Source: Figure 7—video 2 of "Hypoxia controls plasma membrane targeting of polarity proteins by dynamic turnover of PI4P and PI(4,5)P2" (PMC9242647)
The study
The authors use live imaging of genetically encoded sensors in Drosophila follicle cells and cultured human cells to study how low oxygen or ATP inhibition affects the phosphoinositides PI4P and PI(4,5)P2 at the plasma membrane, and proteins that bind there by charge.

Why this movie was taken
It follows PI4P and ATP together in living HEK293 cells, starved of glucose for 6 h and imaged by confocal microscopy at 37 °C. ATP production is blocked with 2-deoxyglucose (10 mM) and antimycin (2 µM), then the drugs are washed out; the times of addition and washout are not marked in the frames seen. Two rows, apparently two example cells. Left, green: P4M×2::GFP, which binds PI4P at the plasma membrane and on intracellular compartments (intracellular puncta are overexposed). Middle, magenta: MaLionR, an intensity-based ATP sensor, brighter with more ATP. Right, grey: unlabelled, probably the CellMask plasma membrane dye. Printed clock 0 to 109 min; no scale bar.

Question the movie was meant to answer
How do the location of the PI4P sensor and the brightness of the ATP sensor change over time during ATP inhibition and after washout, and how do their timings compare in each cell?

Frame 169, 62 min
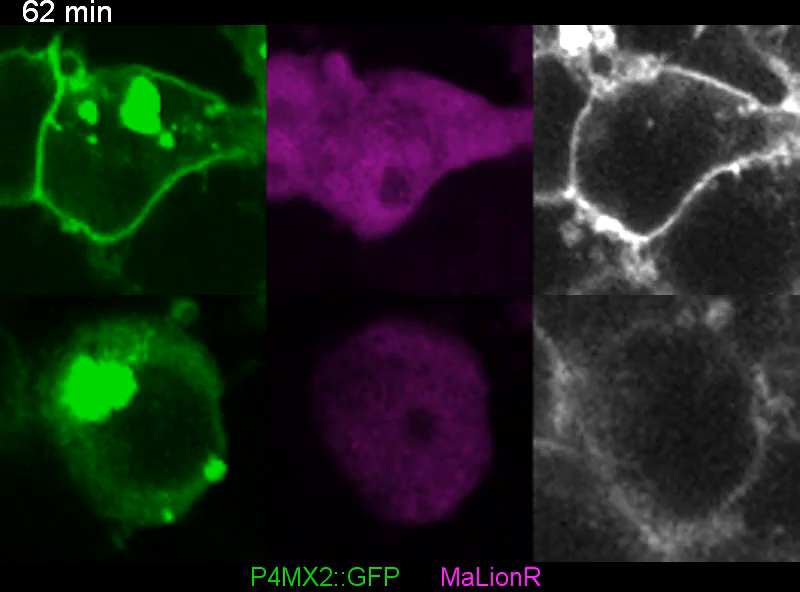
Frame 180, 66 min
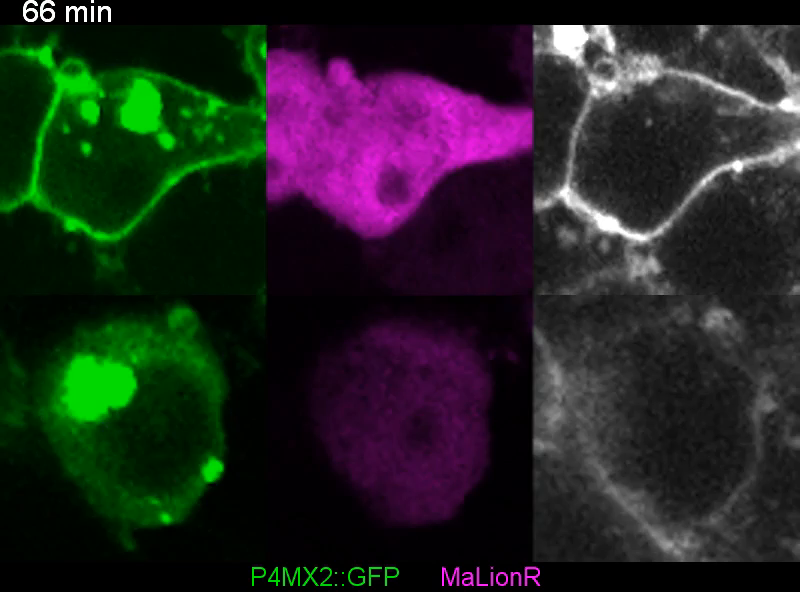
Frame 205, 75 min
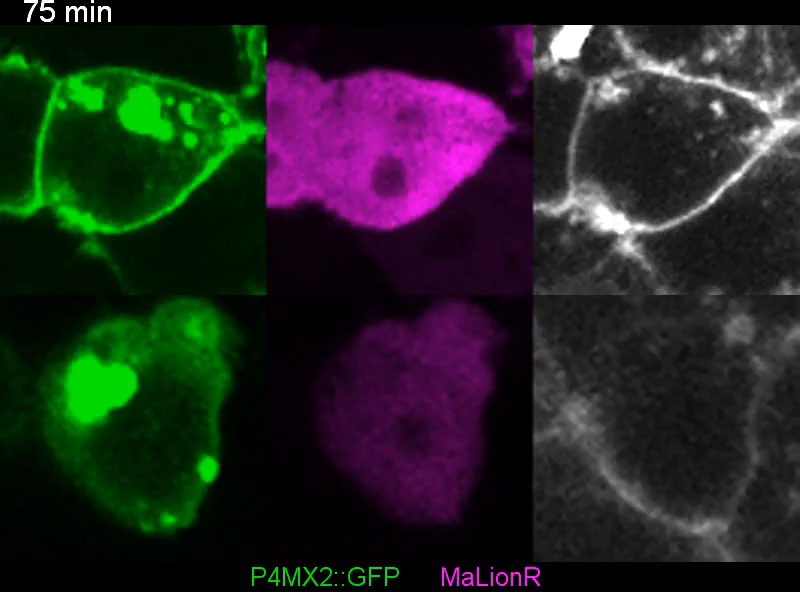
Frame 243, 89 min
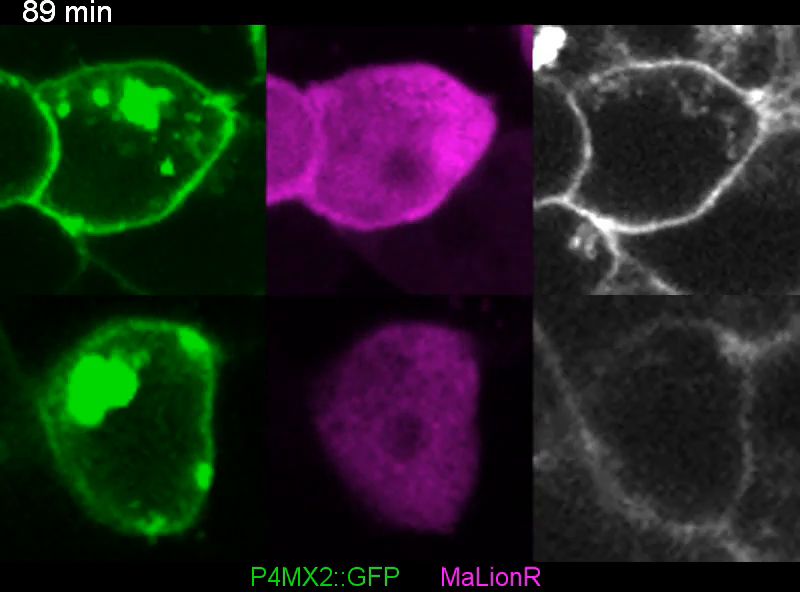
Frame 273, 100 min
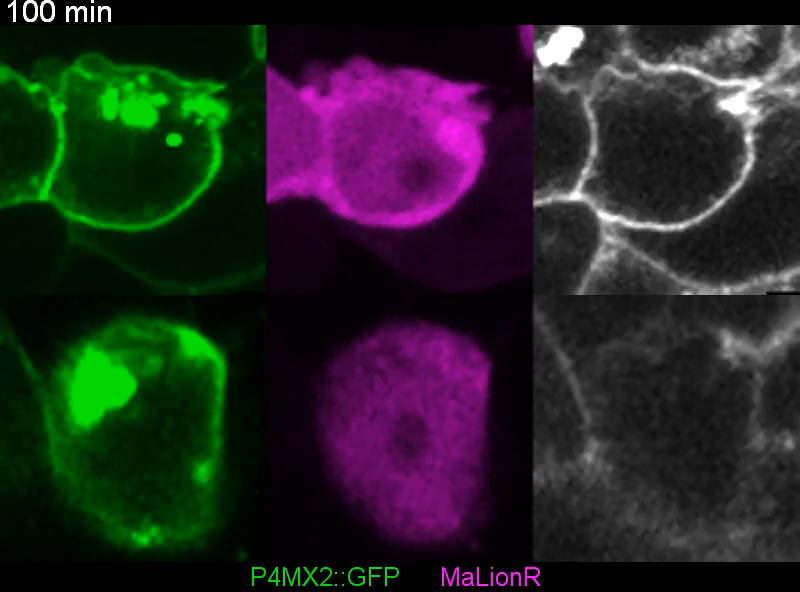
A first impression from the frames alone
Touching cells in the upper field seem to regain ATP together, so recovery timing may belong to the field or cell group rather than to each cell. In the upper row, MaLionR returns at about 62-66 min in the main cell, the contacting left neighbour becomes bright over the same recovery, and the very weakly expressing neighbour below reappears by about 66 min. The lower-row cell stays dim until about 102 min. The earlier reading was that each cell recovers on its own schedule, but this grouping allows local washout, local density or metabolic coupling. Gap junctions can pass small metabolites in many cultured cells; whether they matter here is inference. Only one cluster and one other cell are seen.

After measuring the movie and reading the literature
Touching cells regain ATP only partly together
After an energy-blocking drug was washed away, three of five touching human cells regained their ATP signal within about two minutes of one another, but the other two lagged the main cell by roughly 9 and 17 minutes, so recovery does not belong to the whole group.

The tests that would establish group-wise recovery cannot be run on this cropped movie: many touching and distant pairs, blocked gap junctions, a washout tracer. The one test that can be run, whether touching cells ever recover far apart, goes against the idea for two of four neighbours.

Block of glucose breakdown and respiration dims the ATP sensor in all cells at nearly the same time; after washout it returns at different times. The first reader saw touching upper cells returning together. That is true for three of five. After removing repeated frames, the left neighbour, main cell and dim lower-right neighbour half-recover at 61.7, 62.5 and 64.0 min. The dim cell is not just lit by its bright neighbour: it lags, overshoots its start and shows a nucleolus-like spot. The lower-row cell half-recovers only at about 102 min, although both rows share a medium-change step at 47-48 min.

Two other neighbours break the pattern. The upper-right cell stays flat to 68 min, when the main cell is at its peak, and half-recovers at about 71 min; membrane dye and GFP in the same pixels barely change during that rise. The lower-left cell half-recovers at about 79 min. Both are weak measurements: one is at the crop edge and moves later; the other is a few grey levels above background, and a border shifts near it.

Elsewhere the evidence is split. In Figure 7-video 3, one touching pair agrees near 81 min, though the neighbour saturates and the two separate later in the rise; the other pair differs by 4.2 min; the rows differ by about 15 min, so a local influence remains possible. A hypoxia pair agrees, but hypoxia recovery is fairly uniform anyway. The rows were chosen as contrasting examples, so their difference does not show that fields have their own times.

What is seen is a spread of about 18 min within one cluster. The cause is untested. Main and left have similar sensor brightness and may be sisters (inference). Gap junctions could contribute, since wild-type HEK293 pairs are electrically coupled, but coupling was not measured here and would have to leave out two touching cells.

The paper already says recovery is asynchronous across cells and plots these two cells. The passages and figures I opened do not compare neighbours, and my searches found no equivalent, which does not prove absence. What is left as new is a small set of neighbour times, a minor elaboration.

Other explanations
1. Local washout or local density sets a field-wide start (about 0.15). For: rows differ by about 15 min in video 3 and about 39 min here. Against: a 17 min spread inside one small field. A medium-change step at the same minute in both rows marks solution exchange, not local drug removal. Untested: no tracer or uncropped field.
2. Gap-junction sharing (about 0.1). For: wild-type HEK293 pairs are electrically coupled, median 100% of pairs, about 4.9 nS (PMC11346430). Against: 2 of 4 touching neighbours lag. Untested: coupling under ATP loss.
3. Cytoplasmic bridge or fusion of main and left (below 0.1). For: similar brightness, 0.8 min difference. Against: a CellMask- and P4M-lined border between them.
4. Spill-over or motion mimicking recovery: below 0.05 for lower-right; about 0.1 for upper-right; about 0.2 for lower-left timing.
5. Selection: the legend presents the two rows as contrasting types (n=9 and n=6), so the row gap is not evidence that a field has one time, whichever explanation is right.

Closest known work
Nearest, opened: PMC9242647 (source; passages and figures): same cells, asynchronous recovery across cells. Left as new: only the per-neighbour times in one cluster.
PMC11346430 (passages opened): wild-type HEK293 pairs are gap-junction coupled through Cx43/Cx45; no ATP depletion.
PMC6110572 (passages opened): single-cell ATP by flow cytometry with glycolysis and respiration blocked; no spatial information.
PMC6456002 (abstract opening only): single-cell ATP biosensor imaging; neighbours not mentioned there.
PMC3001896 (abstract opening only): cell-to-cell variation in mitochondrial mass, a possible intrinsic source.
PMC11120766 (abstract opening only): gap-junction metabolic cooperation, cumulus-oocyte; different system.

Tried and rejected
Tests the group claim needs that cannot be run here: many touching against distant pairs in uncropped fields, a gap-junction blocker or connexin knockout, sparse plating, washout tracer. The one available test, whether touching neighbours ever recover far apart, came out against the claim for 2 of 4 neighbours.
Spill-over as the cause of the lower-right rise: rejected. Motion as the cause of the upper-right rise at 68-74 min: not supported by CellMask and GFP. Row clock mismatch: rejected by shared fall and step. Lower-row neighbours could not be timed: the left patch fades before the drug effect and the upper-right one leaves the corner. Late lower-right near-strip values dropped because the main cell moves in. Video 3 top-left object: saturated and irregular, not used as a pair.

